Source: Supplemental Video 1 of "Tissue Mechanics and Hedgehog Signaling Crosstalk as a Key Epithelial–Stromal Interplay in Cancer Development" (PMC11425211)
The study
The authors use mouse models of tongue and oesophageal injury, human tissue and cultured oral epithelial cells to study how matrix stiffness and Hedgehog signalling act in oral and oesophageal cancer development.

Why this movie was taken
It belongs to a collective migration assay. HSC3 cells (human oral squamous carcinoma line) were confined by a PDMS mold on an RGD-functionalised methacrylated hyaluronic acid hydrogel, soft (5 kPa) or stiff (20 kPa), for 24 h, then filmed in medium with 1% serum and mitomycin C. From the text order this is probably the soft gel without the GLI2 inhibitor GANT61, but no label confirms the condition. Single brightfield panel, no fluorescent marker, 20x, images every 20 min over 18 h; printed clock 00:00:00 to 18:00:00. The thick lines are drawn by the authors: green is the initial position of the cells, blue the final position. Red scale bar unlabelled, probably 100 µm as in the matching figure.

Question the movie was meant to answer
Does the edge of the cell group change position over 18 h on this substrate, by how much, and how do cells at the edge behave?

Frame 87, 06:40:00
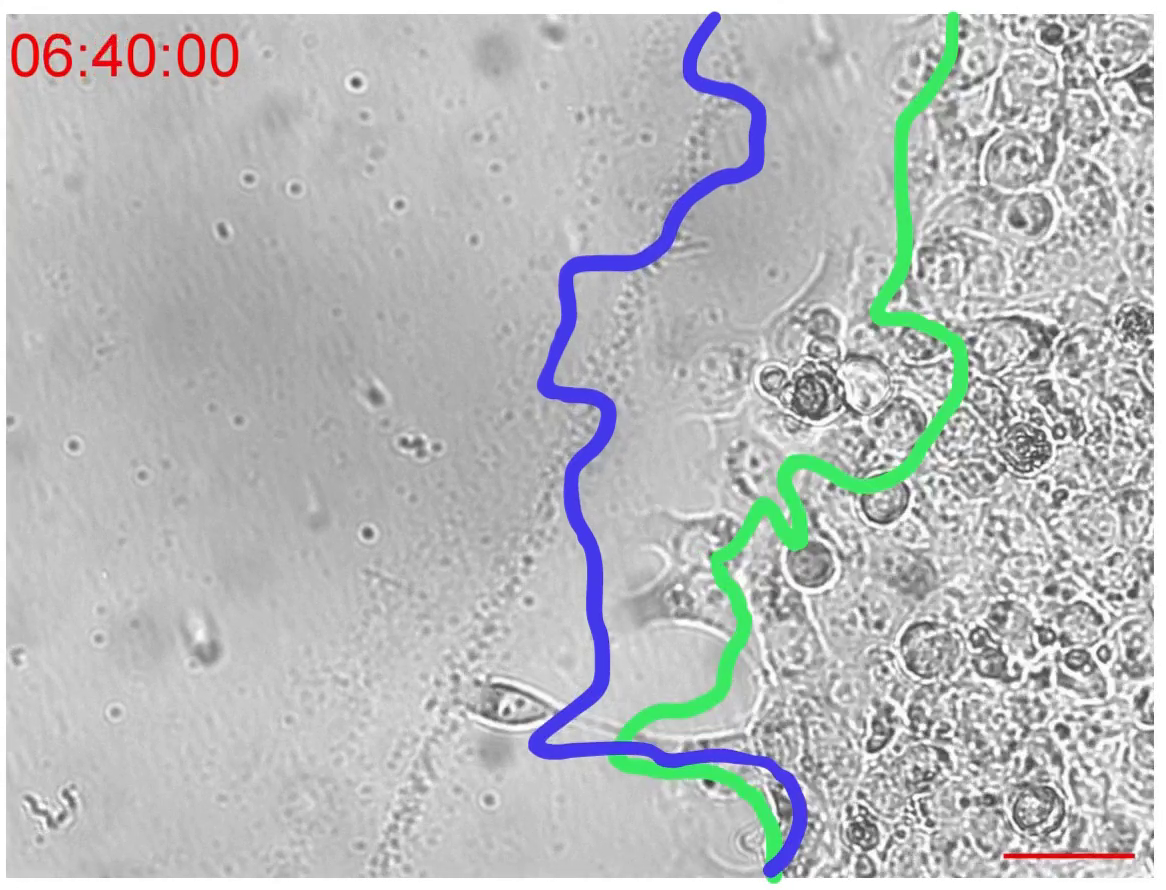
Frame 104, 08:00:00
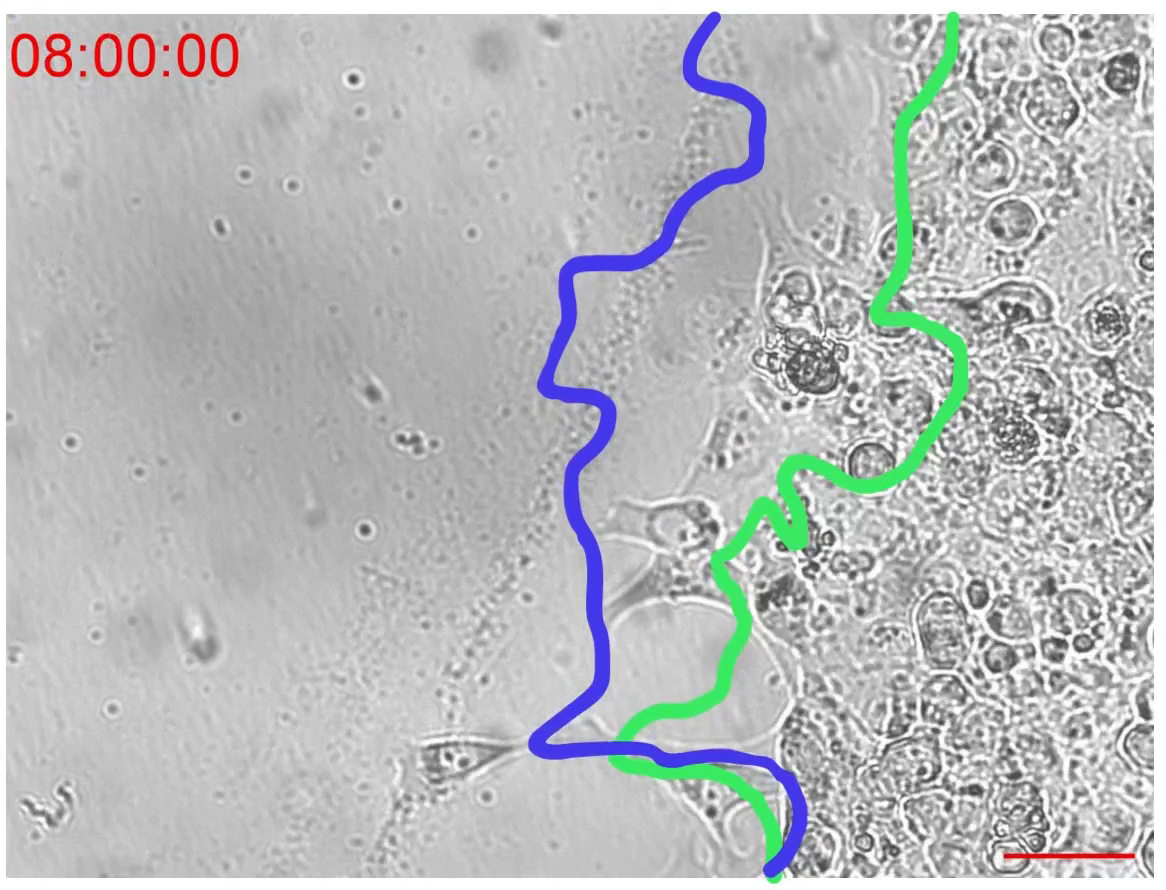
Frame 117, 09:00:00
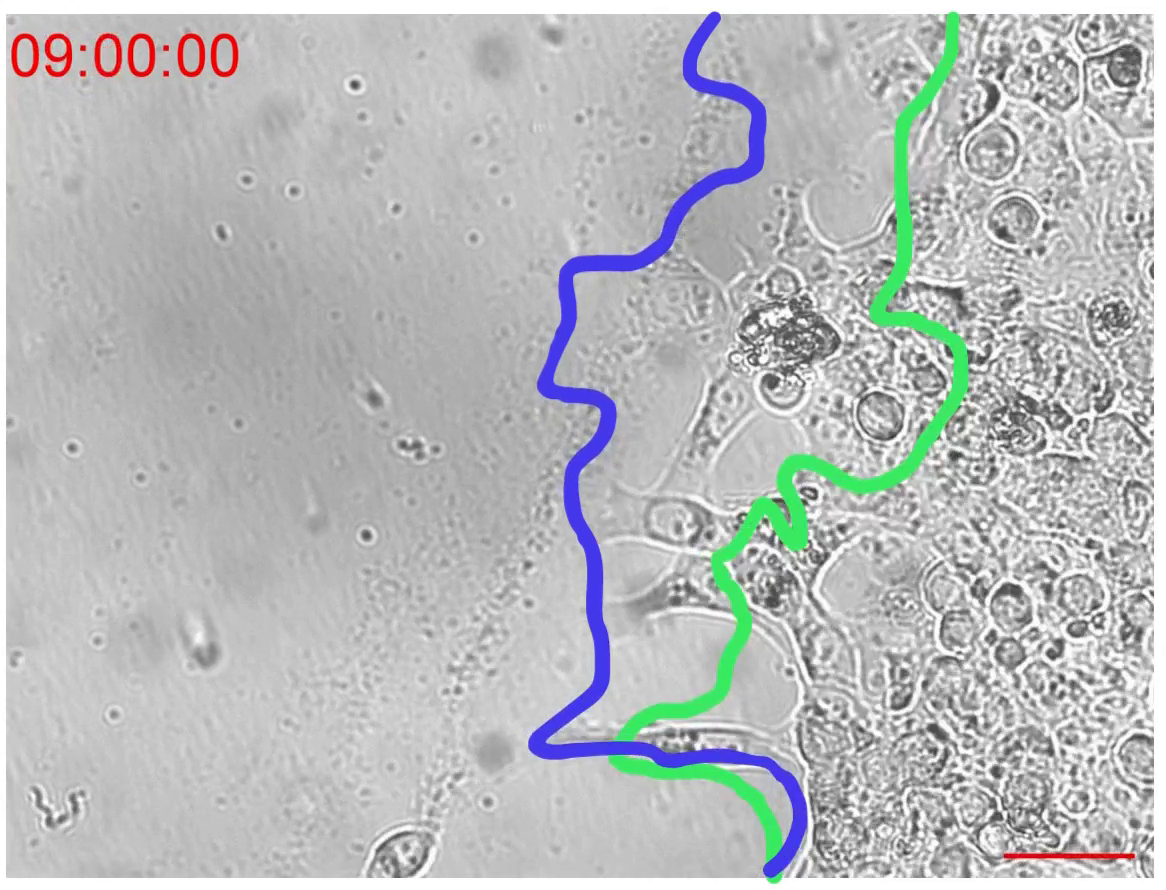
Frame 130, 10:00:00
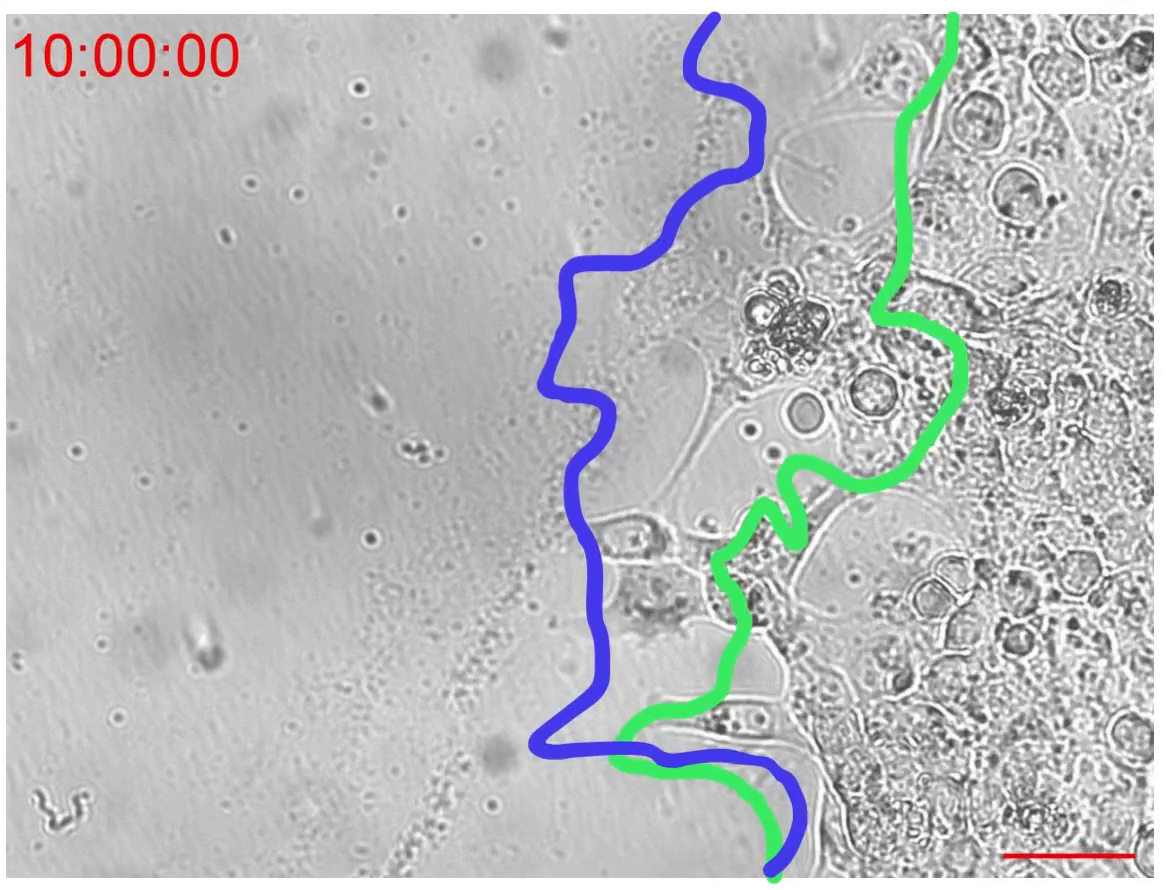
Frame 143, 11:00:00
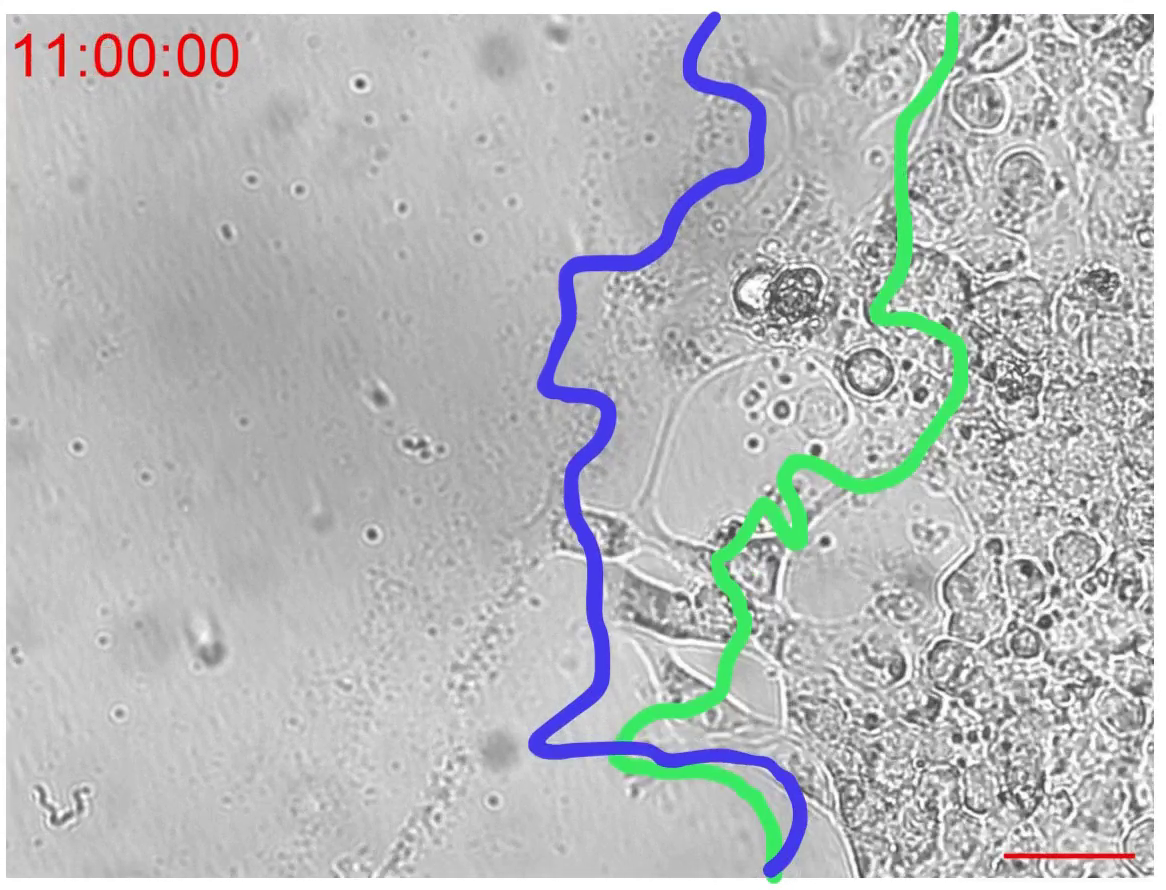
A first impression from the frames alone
The escaping leader seems to turn at a pre-existing dotted band and follow it out of view. Seen: a dotted linear band lies on the free gel from the first frame. The leader moves straight outward until about 06:40-07:00. It then reaches the band, changes course by roughly a right angle, and between 08:00 and 09:00 moves quickly down along it until it leaves view. A rounded cell enters at about 14:20, near where the band meets the field edge. Known: carcinoma cells can follow grooves, adhesive deposits or old migration tracks. Inference: the band may be a mold mark, scratch, enriched RGD/protein line or old cell track that guides single-cell escape. If so, this escape says more about a local gel feature than about stiffness or GLI2. The notes describe the escape but not the band or the turn. It is one cell, so coincidence is possible.

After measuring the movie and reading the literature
Escaping cancer cell turns along a surface line
One cancer cell that left its sheet turned where it met a faint grainy line already on the gel and ran roughly along it out of view, whereas a second cell front that reached the line did not run along it but stripped that stretch from the gel; whether the line caused the turn is untested.

What would decide this was not available: more escapes with and without such a line, made-to-order lines, or a stain for the line. One of two contacts followed in the lower field turned along it. The cause is therefore open.

The turn itself is real. A straight grainy line lies on the cell-free gel from the first image. The leading cell leaves the sheet and comes within 13 µm of the line by 07:00. It then changes course by roughly 60-80 degrees and leaves the field by about 09:00, on a heading 1-15 degrees from the line depending on the end points used. Single steps scatter widely, the body lies across the line for the first hour, and the fastest movement coincides with release of a long rear tail. It is loose following, and the line need not explain the speed.

The line is not dirt on the optics. Where the cell travelled, it was shifted 14 µm and stayed there, while an untouched stretch moved less than 1 µm. From about 11:20 a second cell front spread up to the line, its edge lying along it at 14:00-14:40, then pulled back. It did not run along the line. The stretch it had reached was stripped: texture fell from about 160 to 8, below the 48 of neighbouring gel, with bare gel in view. So the line is a loosely held deposit at cell level.

Guidance along this deposit is my first choice, at about half. The strongest rival is that the line is a border: the leader's nucleus never crossed it and the second front stopped near it. Against a strict border, the upper sheet front went slightly beyond. Chance agreement within 15 degrees is about one in six. In Video 2, one leader without a line did not turn, but neither other movie holds a comparable line, so repetition is not testable. The rounded cell at 14:20 cannot be identified.

The line may be a mark or residue of the PDMS mold; this is inference. The passages read do not report it, and Fig 3C shows only end points. That figure labels this field 20 kPa + GANT61, so the assumed soft-gel condition is probably wrong. One cell cannot weigh a local cue against stiffness or GLI2. Cancer cells following and erasing deposited tracks is already published with many cells and a mechanism (PMC10431708). What remains is one further instance and a caution about local gel features in this assay.

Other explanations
1) Boundary, not rail (about 28%): the line, or the grainy gel beyond it, is less favourable and cells stop or slide there. For: the leader's nucleus does not cross; the second front's edge settles along the line, goes little beyond it and retracts. Against: the upper front passes slightly beyond at y=310; both cells grip the line.
2) Coincidence (about 18%): chance of a match within 15 deg of an undirected axis is about 1 in 6 (calculation), and one cell cannot exclude it.
3) Tail tether or recoil (about 5% for the turn, likelier for the speed): release comes after the turn begins.
4) Dirt on optics or out-of-plane line (<1%): excluded by local displacement and removal.
5) Stage drift (<1%): corrected; far too small.

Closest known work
PMC10431708 (opened) is nearest: MDA-MB-231 cancer cells adhere to, follow, engulf and erase membranous tracks left by fibroblasts. Same: cancer cell running along a line on the substrate, and loss of such a line. Differs: there many cells, known material and mechanism, on glass; here one HSC3 cell, unknown line on a hydrogel, and the full removal was by a second front that did not follow. What is left as new is only this single instance in a stiffness migration assay.
PMC8257581 (opened): MDCK cells deposit fibronectin- and laminin-containing footprints that steer later paths; printed lines and identified proteins, unlike here.
PMC5394287 and PMC6244288 (search results only): carcinoma contact guidance on engineered cues.

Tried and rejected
My first draft gave the post-contact heading as within 2 deg of the band; end-point choice widens this to 1-15 deg. It also said later cells removed the line; the followed case is one second front, now checked against bare gel. Automatic front tracing failed late in Video 3 and was noisy elsewhere, so its speeds are not used. Automatic cell segmentation merged with drawn lines. Phase-correlation drift was jittery, replaced by particle templates. A general stall of sheet fronts at grainy regions was considered but the Video 3 edge is diffuse and the drawn line contaminates the measure, so it is not claimed.

